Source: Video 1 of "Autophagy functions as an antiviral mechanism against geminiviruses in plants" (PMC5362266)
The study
The authors work in Nicotiana benthamiana plants with Cotton leaf curl Multan virus and its betasatellite, which encodes a single protein, βC1. They ask how βC1 relates to the plant autophagy protein ATG8, and what autophagy does during infection.

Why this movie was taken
It is a time-lapse follow-up to still images from a bimolecular fluorescence complementation (BiFC) assay. One half of YFP is fused to βC1 (nYFP-βC1) and the other half to NbATG8f (cYFP-NbATG8f); YFP fluorescence is expected only where the two halves are brought together. Both were transiently expressed in leaves by agroinfiltration, and mesophyll cells were imaged by confocal laser scanning microscopy 60 h later. Yellow is YFP fluorescence; red is chlorophyll. Single merged panel, 8 frames; the time between frames is not stated and no clock is printed. Scale bar 10 µm.

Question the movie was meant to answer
Is there a YFP signal in these cells, where in the cell is it, what form does it take, and does it move or change over time?

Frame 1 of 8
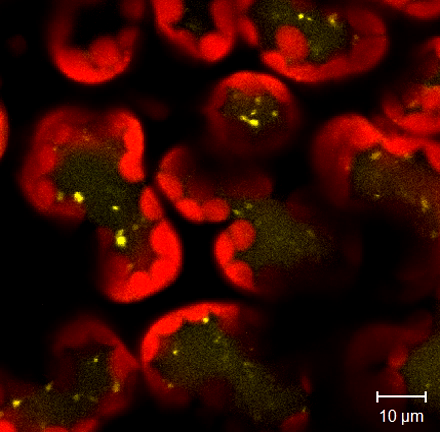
These are leaf mesophyll cells, each normally dominated by a large central vacuole that presses a thin layer of cytoplasm and chloroplasts against the wall. Chlorophyll marks that rim here. In plant autophagy, ATG8 is attached to a lipid on the growing phagophore, where it helps recruit cargo. The closed autophagosome then fuses with the vacuole for degradation. The experiment asks whether viral βC1 comes close enough to NbATG8f for the two YFP halves to assemble. Assembly is essentially irreversible, so the signal reports where complexes are now, not necessarily where they formed. The halves can also join without a true partner interaction, so a non-interacting control matters (PMC4100113).

Most cells already contain discrete YFP puncta, with a weak haze filling the interior. Many puncta sit beside chloroplasts, as expected for peripheral cytoplasm, while others appear within the hazy interior, either in cytoplasm crossing the optical section or in the vacuole. Most are about 1 µm or less, compatible with autophagosomes; the brightest reach about 2 µm and may be clusters or aggregates. The haze could be soluble complex, vacuolar YFP or background fluorescence. It is strong even in the cell at the lower right edge, which shows no clear puncta, so it need not report the complex. Puncta are not evident in the upper-left cell, probably reflecting uneven transient expression or the section plane. A single frame cannot show movement, and without an autophagosome marker the puncta's identity remains provisional.

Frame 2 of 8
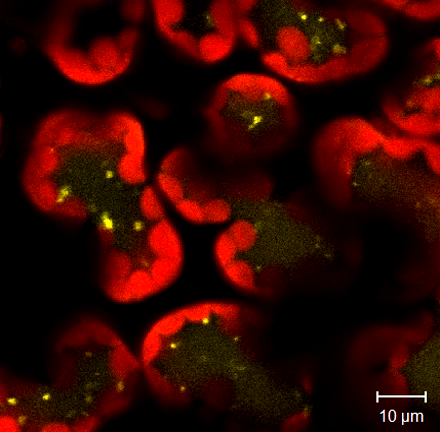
The βC1–NbATG8f puncta are mobile bodies: they have rearranged in most labelled cells while the chloroplasts have barely shifted, so tissue drift cannot explain it. In the lobed cell at left, the bright puncta now occupy different sites, several micrometres from the earlier ones, though the gap between frames is too large to match them individually. Mobility is uneven. In the cell at bottom centre, one punctum stays against its chloroplast and another moves only about 1.5 µm, while the round cell keeps its central cluster but changes its outline and loses some smaller neighbours.

This mix would fit autophagosome-like bodies carried by actin–myosin streaming in thin cytoplasm, with some held in place. Bodies drifting freely in the vacuole would also fit. Irregular, changing outlines favour clusters over single solid aggregates for some bright bodies. Puncta that appear or vanish may simply have crossed the focal plane, so neither formation nor degradation is shown. The interior haze dims by roughly a tenth in most cells, as early bleaching would produce, and without a known interval no speed can be given.

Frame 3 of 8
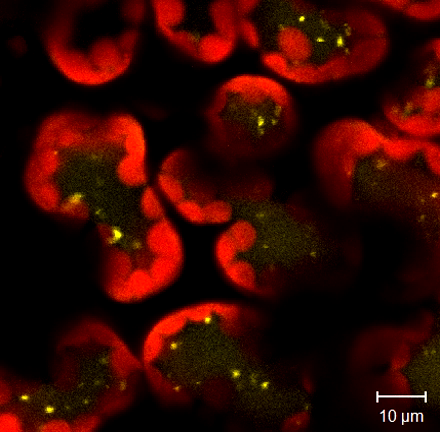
The βC1–NbATG8f bodies keep moving, some along the cell margin and others held in place. In the lobed cell, the two brightest clusters now lie about 2.5–3 µm further along the chloroplast-lined edge, both displaced the same way, if they are the same clusters. The chloroplasts themselves barely move. Shared direction along the periphery modestly favours transport in streaming cytoplasm over random drift in the vacuole. In the bottom-centre cell, two puncta near the chloroplast rim stay within about 0.5 µm, as expected if they are tethered or sit in still cytoplasm.

Two bright puncta now stand out deeper in that same cell, where there was only faint signal before. They probably moved into the optical section or gathered from existing complexes, because newly assembled YFP generally matures slowly; the unknown interval leaves new formation possible. The round cell's cluster gains satellites, again suggesting a loose assembly. The haze dims further in most cells, the opposite of what accumulation of YFP in the vacuole would give, although bleaching could mask a small gain.

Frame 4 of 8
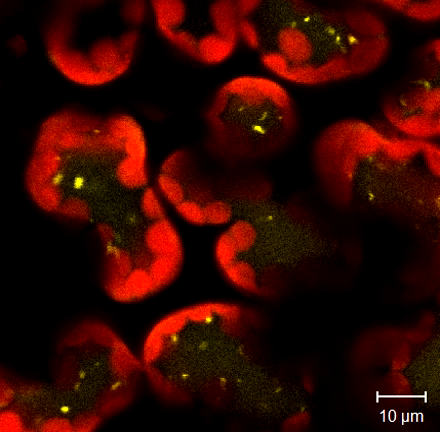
The βC1–NbATG8f bodies are still being redistributed, but not as a steady flow along the margin. In the lobed cell, the brightest body now lies in the hazy interior, nearly 4 µm from the previous upper cluster, with a second body beside the left chloroplasts; the elongated upper cluster may have separated into these two. Only dim signal remains near the lower cluster. This weakens my earlier case for directed peripheral streaming: cytoplasm crossing the section, a transvacuolar strand or the vacuole itself could each hold the brightest body.

In the bottom-centre cell, the two deep bright puncta are no longer at their sites and dimmer ones lie 1–3 µm away, which favours passage through the focal plane over local assembly. The punctum against the upper chloroplasts has stayed put, so its restraint now looks persistent.

Some bodies in the round and right-edge cells look short and elongated. They may be chains or stretched clusters, although movement during the scan could draw out a punctum. The haze keeps dimming slowly, so vacuolar delivery remains undemonstrated.

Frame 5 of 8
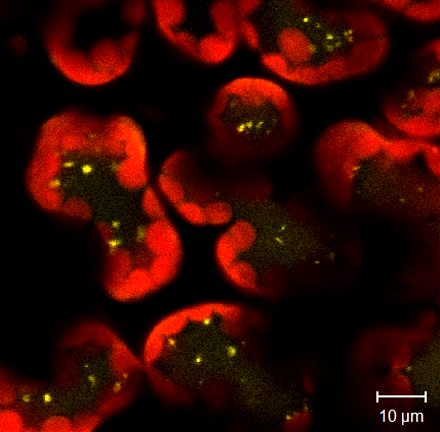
The βC1–NbATG8f bodies keep moving and changing arrangement, and this interval strengthens the case that some bright ones are loose clusters. In the round cell, the signal concentrated in one compact body is now spread along an irregular row of smaller puncta. In the cell at top centre-right, a bright body beside the chloroplast-rich rim gives way to several fine dots at nearly the same place. Clustered vesicles that separate or turn relative to the section would look like this; a single solid aggregate would be less likely to.

In the lobed cell, the brightest body, if it is the same one, has moved about 3 µm toward the upper chloroplast layer. Signal has returned near the dim lower site, and bright deep puncta are again present in the bottom-centre cell. Such reappearance fits traffic through the focal plane better than rounds of degradation and new assembly. The rim puncta there still shift by less than 1 µm, consistent with local restraint.

YFP-channel signal over the chloroplasts has about doubled since the first frame in every cell with a clear rim, including those almost without puncta. In other plant material, bleaching chlorophyll with laser light raises chloroplast autofluorescence in this range (PMC4814121), so this is probably a light effect on the plastids rather than βC1–NbATG8f gathering there. The interior haze meanwhile continues to dim.

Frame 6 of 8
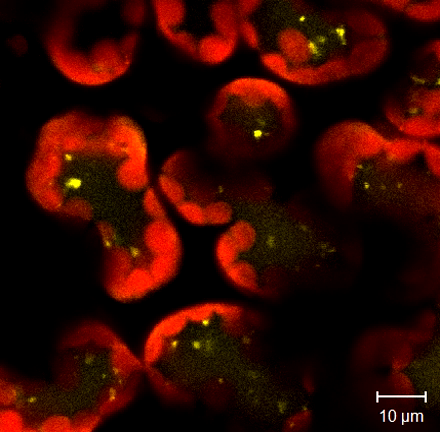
The βC1–NbATG8f bodies seem to gather as readily as they spread, so the dispersal in the last interval was not a one-way breakup. In the round cell, the row of small puncta gives way to one compact bright body with a faint neighbour. In the cell at top centre-right, fine dots give way to larger irregular clumps. Vesicles jostled together in moving cytoplasm could do this without fusing, and so could a flexible chain turning relative to the section. Exchange of different bodies through the focal plane remains possible.

In the upper part of the lobed cell, three bright bodies become two, and the brighter is broader than any of the three. It lies about 4 µm both from the previous brightest body and from the one at the left margin, so either may have moved there, or the two may have come together. Neither reading fits steady flow in one direction. The upper rim punctum in the bottom-centre cell has barely moved, reinforcing its local restraint. The interior haze does not rise in step with the dimming of puncta elsewhere, so that dimming cannot be read as vacuolar degradation.

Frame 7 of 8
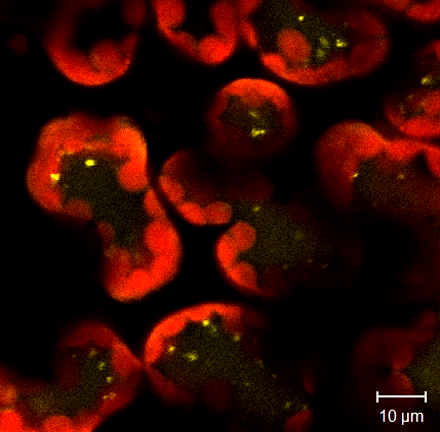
The lobed cell's βC1–NbATG8f bodies are redistributed again: one broad bright body and a smaller neighbour give way to two bright bodies about 8 µm apart, while the lower-lobe puncta fade almost to background. The broad cluster may have split, or the neighbour may have moved more fully into focus; 4–5 µm displacements make either pairing possible. One body now lies within the chloroplast layer. That favours peripheral cytoplasm over the vacuole for this body, allowing for blur from just above or below.

The round cell's compact body opens into a short row at nearly the same place, so its assembly again looks loose and changeable rather than progressively condensing. In the bottom-centre cell, the upper rim punctum stays put while a deep one shifts about 2–3 µm, if it is the same. Held and mobile bodies therefore share one cytoplasm, probably reflecting local attachment or uneven streaming. The haze stays well below its starting level in most cells, with no gain that would suggest vacuolar delivery.

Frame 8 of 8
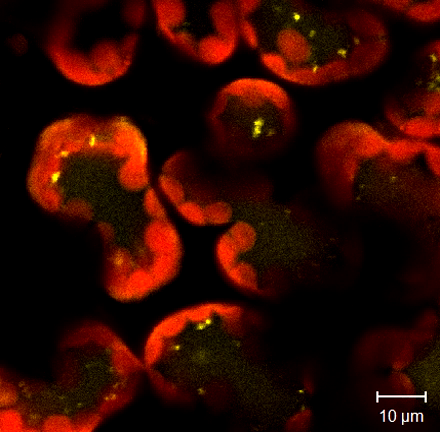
The lobed cell's brightest βC1–NbATG8f bodies now lie in its peripheral cytoplasm. The left-margin body holds its site, another brightens nearby, and the body that lay just inside the rim, if it is the same one, has moved about 4–5 µm into the upper chloroplast layer. Dim signal also returns in the lower lobe. This supports a cytoplasmic location for the rim bodies, though not for every deep punctum. The diffuse YFP-channel glow along the chloroplasts is a separate matter: it has built up gradually in every cell with a clear rim, to about three times its starting level, including the upper-left cell, which is almost free of puncta. That fits light-driven chloroplast autofluorescence (PMC4814121) better than complexes gathering at plastids.

The round cell's short row becomes an upright cluster, as a loose assembly would if it turned or regrouped. In the bottom-centre cell, the deep puncta fade while the upper rim punctum stays within about 0.5 µm, now with a close neighbour.

Across the movie, YFP marks mobile, rearranging puncta with some held locally. That is consistent with βC1 and NbATG8f lying close together, and autophagosomes remain plausible. The interior haze has declined, by a third to a half in most cells, so vacuolar delivery is not shown, and BiFC alone cannot establish direct binding or autophagic flux.

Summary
In plant autophagy, lipid-attached ATG8 helps recruit cargo to the growing phagophore, which closes into an autophagosome and fuses with the vacuole. Here, YFP reports where viral βC1 and NbATG8f have come close enough for the YFP halves to join. Because that joining is nearly irreversible, the movie follows where complexes travel rather than each binding event. No interval is known, so times are frame numbers.

In frame 1, most mesophyll cells already contain puncta and a weak interior haze. From frames 2 to 8 the puncta rearrange while chloroplasts shift by only about 0.5 µm in all, so the bodies are probably carried in streaming cytoplasm. Some stay at the chloroplast-lined edge, notably in the bottom-centre cell. The round cell's cluster is compact in frame 4, a row in frame 5, compact in frame 6, a short row in frame 7 and upright in frame 8. In the lobed cell, bright bodies change heading and lie mainly in the periphery by frame 8. Two slow changes run beneath this traffic: the interior haze fades, and YFP-channel signal over the chloroplasts rises about threefold. No formation, fusion or degradation is demonstrated.

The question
The movie answers most of the question, but not what the puncta are. YFP is present in most cells in every frame, as discrete puncta of about 1 µm or less and brighter bodies of about 2 µm. Many lie beside chloroplasts, and frames 7 and 8 best support peripheral cytoplasm for some; deeper ones remain unplaced. Movement is clear from frame 2 onward, and frames 5 to 8 show clusters changing form. The signal is consistent with close association of βC1 with NbATG8f. The paper's companion movie adds support without split YFP: most YFP-βC1 puncta there coincide with CFP-NbATG8f puncta. Split halves can join by themselves (PMC4100113), so without a non-interacting control or an independent autophagosome marker this movie cannot establish direct binding, autophagosome identity or flux.

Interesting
1. Held and mobile puncta share a cell. The bottom-centre cell's upper rim punctum stays put through frame 8. It could be tethered to ER or a chloroplast, or sit in still cytoplasm. Confidence is high in the restraint, low in its cause. Test with ER and chloroplast-envelope markers, and with actin disruption.

2. Bright bodies spread and regroup, most clearly in the round cell (frames 4 to 8). They may be clustered vesicles rather than solid βC1 aggregates. Confidence is moderate, since rotation or focal-plane exchange could contribute. Test with fast z-stacks and correlative electron microscopy.

3. Chloroplasts gain YFP-channel signal in every frame, in every cell with a clear rim, even where puncta are almost absent; the companion movie, with different fusions, shows the same. In Marchantia, laser bleaching of chlorophyll raises chloroplast emission in this range (PMC4814121). Confidence is high that this is not complexes moving to plastids, moderate that it is light-driven autofluorescence. Test with spectral imaging of uninfiltrated leaves.

4. The haze fades by a third to a half in most cells and is strong even where puncta are not clear. In the companion movie a similar fading haze lies in the CFP channel, not with YFP-βC1. It is probably bleaching background at least in part, so it is a poor measure of vacuolar delivery. Confidence is moderate. Test with uninfiltrated leaves and a tonoplast marker.

